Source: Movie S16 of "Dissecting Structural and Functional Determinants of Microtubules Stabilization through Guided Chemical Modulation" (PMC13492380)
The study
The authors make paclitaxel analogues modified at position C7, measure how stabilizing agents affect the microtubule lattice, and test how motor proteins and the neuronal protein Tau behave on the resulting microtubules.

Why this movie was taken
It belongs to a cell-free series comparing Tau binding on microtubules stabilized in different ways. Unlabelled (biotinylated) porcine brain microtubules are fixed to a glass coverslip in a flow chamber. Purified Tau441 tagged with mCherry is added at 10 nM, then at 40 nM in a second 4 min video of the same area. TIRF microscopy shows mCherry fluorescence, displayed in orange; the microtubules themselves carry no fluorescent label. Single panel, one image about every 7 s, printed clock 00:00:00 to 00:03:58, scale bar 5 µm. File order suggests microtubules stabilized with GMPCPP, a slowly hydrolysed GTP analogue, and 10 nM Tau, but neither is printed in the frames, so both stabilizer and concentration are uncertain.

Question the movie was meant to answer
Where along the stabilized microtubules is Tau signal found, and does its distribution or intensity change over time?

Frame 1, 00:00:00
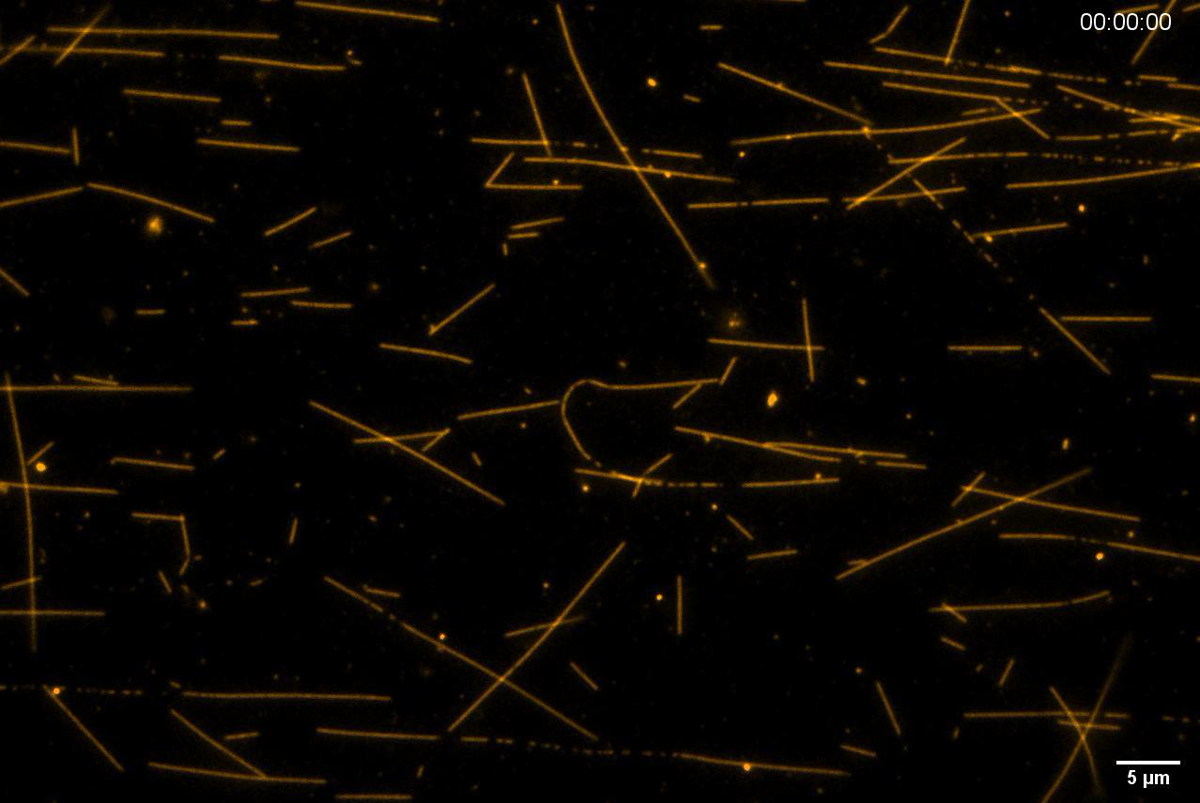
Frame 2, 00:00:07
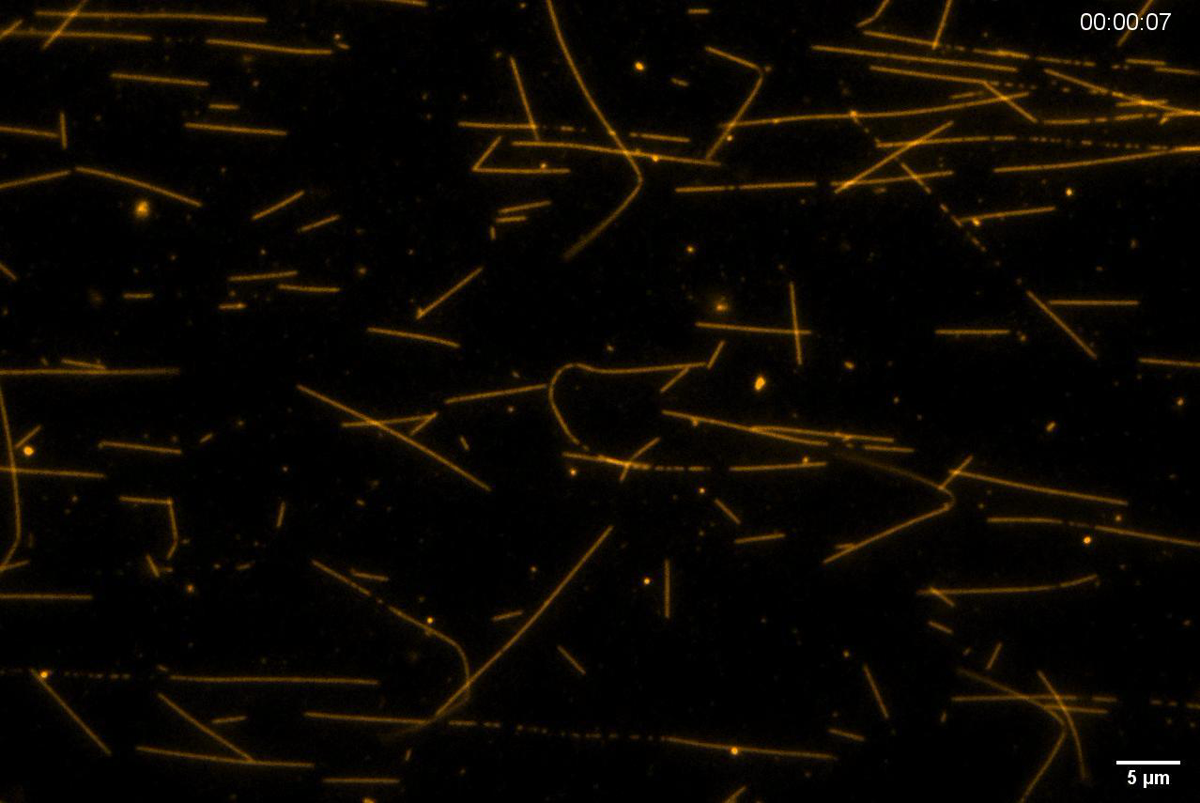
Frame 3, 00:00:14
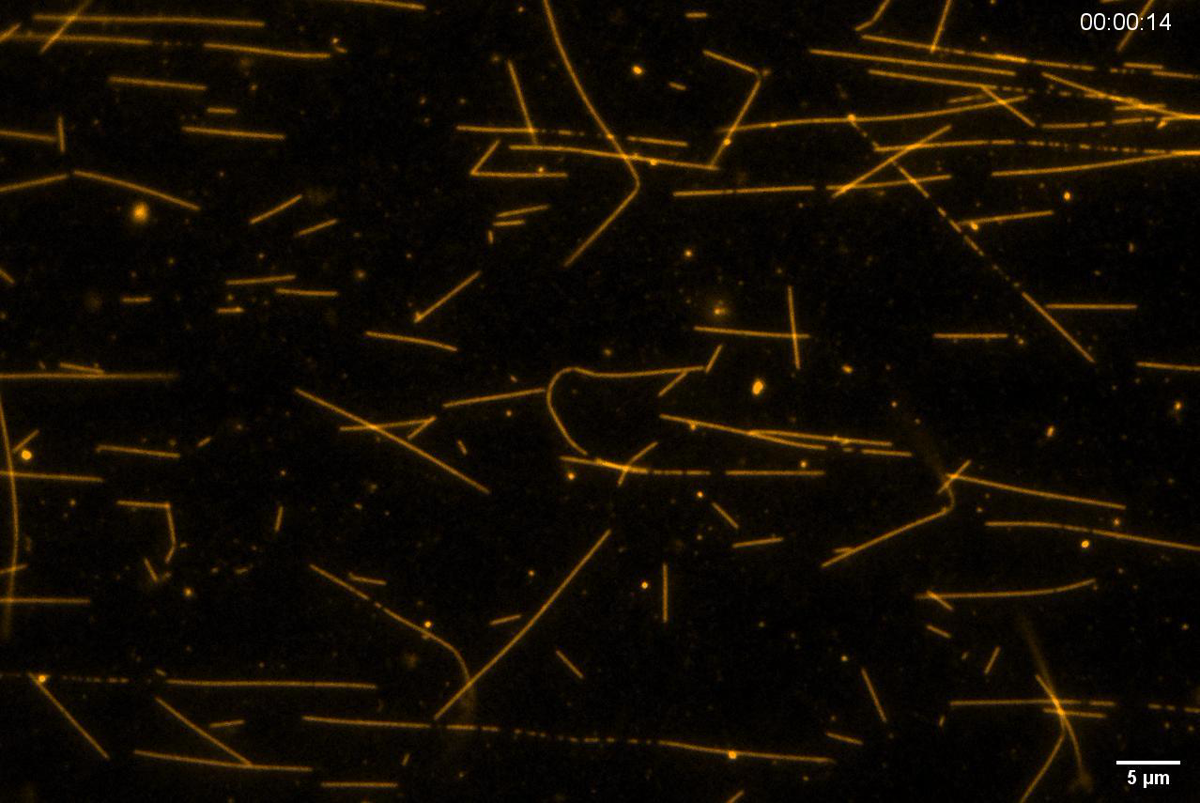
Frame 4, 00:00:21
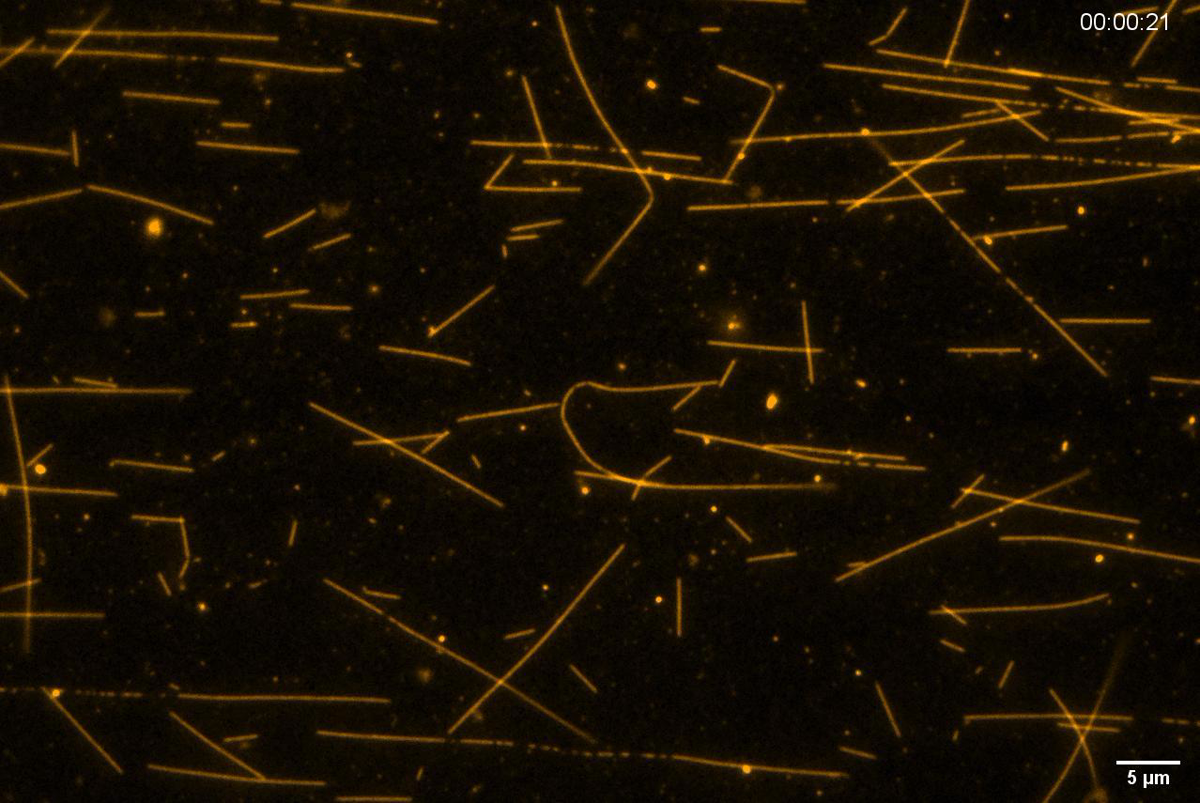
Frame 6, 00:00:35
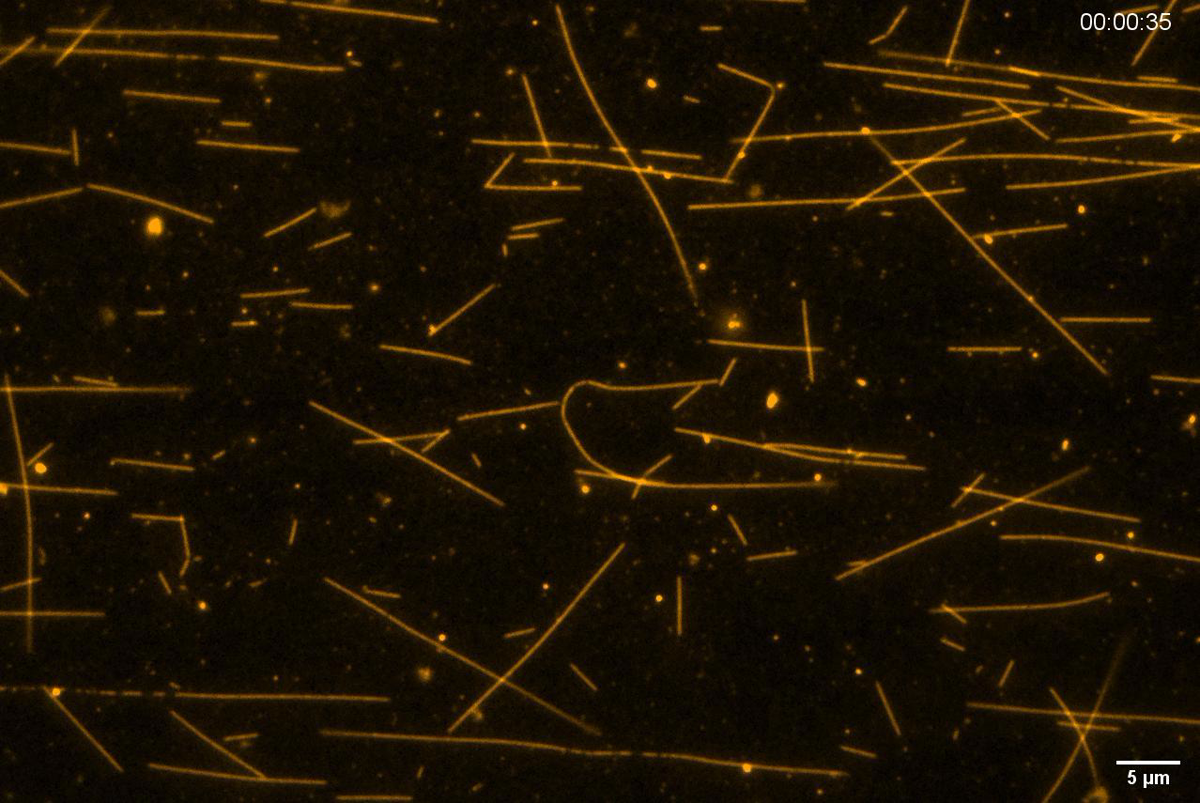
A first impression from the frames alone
Tau coat spreads from patch edges, then closes gaps abruptly, on lattice listed as GMPCPP. Frames: gaps are nearly static at 0:00-0:07, narrow from the flanking patches at 0:14-0:21, and then stretches of about 0.5-1.3 µm often fill within one 7 s interval. Knowledge: edge growth of bounded Tau patches is envelope-like, and cited work reports that irreversibly expanded GMPCPP lattices hardly support envelopes. Inference: either the stabilizer assignment is wrong, the lattice is partly compactable, or a patch-growth mode exists that does not need compaction. Acceleration near closure could mean two advancing fronts condition the lattice between them, but it could also reflect only rising Tau concentration.

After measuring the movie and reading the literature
Tau patches fuse; the GMPCPP label is unreliable
Bright Tau patches really do spread and fuse along five measured microtubules within about a minute, but this looks like ordinary Tau-envelope growth after a rise in Tau concentration, and the 'GMPCPP' label that made it surprising rests on a file order that proved unreliable.

Not tested first: nothing available fixes this movie's stabilizer or dose, and Figure 4 could not be viewed. Supplement si_001 holds no Tau figure; page 1 of si_002 is an HPLC trace.

Tau coats microtubules as a dilute exchanging layer or as dense, sharp-edged patches called envelopes. The first reader saw patches spread and fuse on a lattice listed as GMPCPP, where envelopes should hardly form.

The spreading is real. All 5 measured dashed stretches went from 21-32% covered in the first two frames to 98-100% by frame 8. No gap closed in the first interval (0 of 23); most closed between frames 4 and 7. Gap interiors stayed dim until filled. Abrupt closing is partly right: median last visible width was 0.56 µm, and 5 of 33 closures were 0.8 µm or wider. Edge growth is only part of it: 23 of 33 closing gaps were produced when a larger gap split, so patches inside gaps matter.

The surprise is unsupported. The stabilizer was guessed from file order, and 3 of 3 checks of that order failed: two files listed as Tau show cells, and two listed as different stabilizers show one field (r = 0.956). The main movie opens with patches on a black background that then brightens, as the second of that pair does, while filaments swing. I infer a Tau step to 40 nM. The paper says GMPCPP was bound diffusely and never fully covered, whereas FTX2, 1a and 1b were fully coated. The movie fits the latter. Boundary growth, gap closure and GMPCPP's block on envelopes are described in PMC13128492.

Does closure accelerate? Evidence is mixed. In the main movie visible narrowing sped up in 14 gaps and slowed in 2 of 24, and the final fill beat the previous step in 9 of 28 after allowing for blur. In si_020, with steady background, only 1 of 38 did, though visible steps still leaned faster (11 against 6 of 33). Simulated constant 30 nm/s edges reproduce sudden loss of 0.5-0.8 µm gaps but not wider ones. Rising Tau and inner patches are the simplest causes; conditioning of the lattice between fronts is not excluded.

Edge speeds are tens of nm/s, while the paper prints 0.46-1.5 µm/s; a unit slip is possible, unproven.

Overall: a confirmed observation of known biology with an unreliable label; low interest.

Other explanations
A. Genuine GMPCPP with non-compaction patch growth: about 6%. For: listed label only. Against: label order unreliable (3 of 3 checks) and the paper's own GMPCPP description. Decisive test (source metadata) unavailable.
B. Approaching fronts condition the lattice so closure accelerates: about 12%. For, in the main movie: among visible steps, the last narrowing was faster than the one before in 14 gaps, slower in 2 (n = 24; median 0.24 against 0.08 µm/7 s). After allowing for blur, the final fill was faster than the preceding step in 9 of 28, not faster in 19; among those closing in frame 5 or later, 7 of 20. Against: in si_020, where background is steady, the final fill was faster in only 1 of 38 gaps that did close, and no gap of 0.8 µm or more closed in one interval (0 of 40). Yet visible steps there also lean faster (11 faster, 6 slower, n = 33), so constant speed is not proved. Rising Tau explains the difference but was not separated from B; si_020 also differs in lattice or dose. Constant 30 nm/s simulated edges make 48-66% of 0.5-0.8 µm gaps vanish in one interval, but 0% of 0.8-1.2 µm gaps; those need about 60 nm/s or inner patches.
C. New or growing patches inside gaps: likely a real contributor (23 of 33 split-born closures), not separable from dim existing patches at 7 s sampling. Compatible with the main explanation.
D. Display, focus or drift artefact: under 3%. Gap positions are fixed on the filament while neighbouring stretches stay bright, and survive registration.
E. Separate short microtubules lined up: under 3%; gaps fill to continuous filaments along the same path. No IRM image is available to test it directly.

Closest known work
Nearest: PMC13128492 (passages read): envelopes grow and shrink only at their boundaries; in cells, Tau gaps close and patches regrow to full cover with constant patch density; GMPCPP prevents envelopes. Same: boundary growth, gap closure, full cover. Differs: trigger (pH recovery), cells.
PMC13492380 (source, passages read): same assay, envelope growth and full coating; no individual gap analysis.
PMC13619133 (passages read): GMPCPP does not support cooperative envelopes (0.07 against 0.18 per µm on taxol). No closure kinetics.
Primary studies (Siahaan 2019, 2022; Tan 2019) were not found in the search and not read.
Left as new: only the unseparated faster late filling of some gaps in one movie.

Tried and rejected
Main movie as continuation of si_020 or si_023: rejected (r = 0.09, 0.06). si_030 as its 10 nM partner, and si_025 as a test of label order: both are cell movies. True file order not resolved. Uniform brightening: rejected. My first argument that narrowing slows with gap width in si_020 was weakened by persistent dark spots there; replaced by tracking only gaps that close, which is less one-sided. A constant-speed account of all closures is not supported for the 5 of 33 widest.

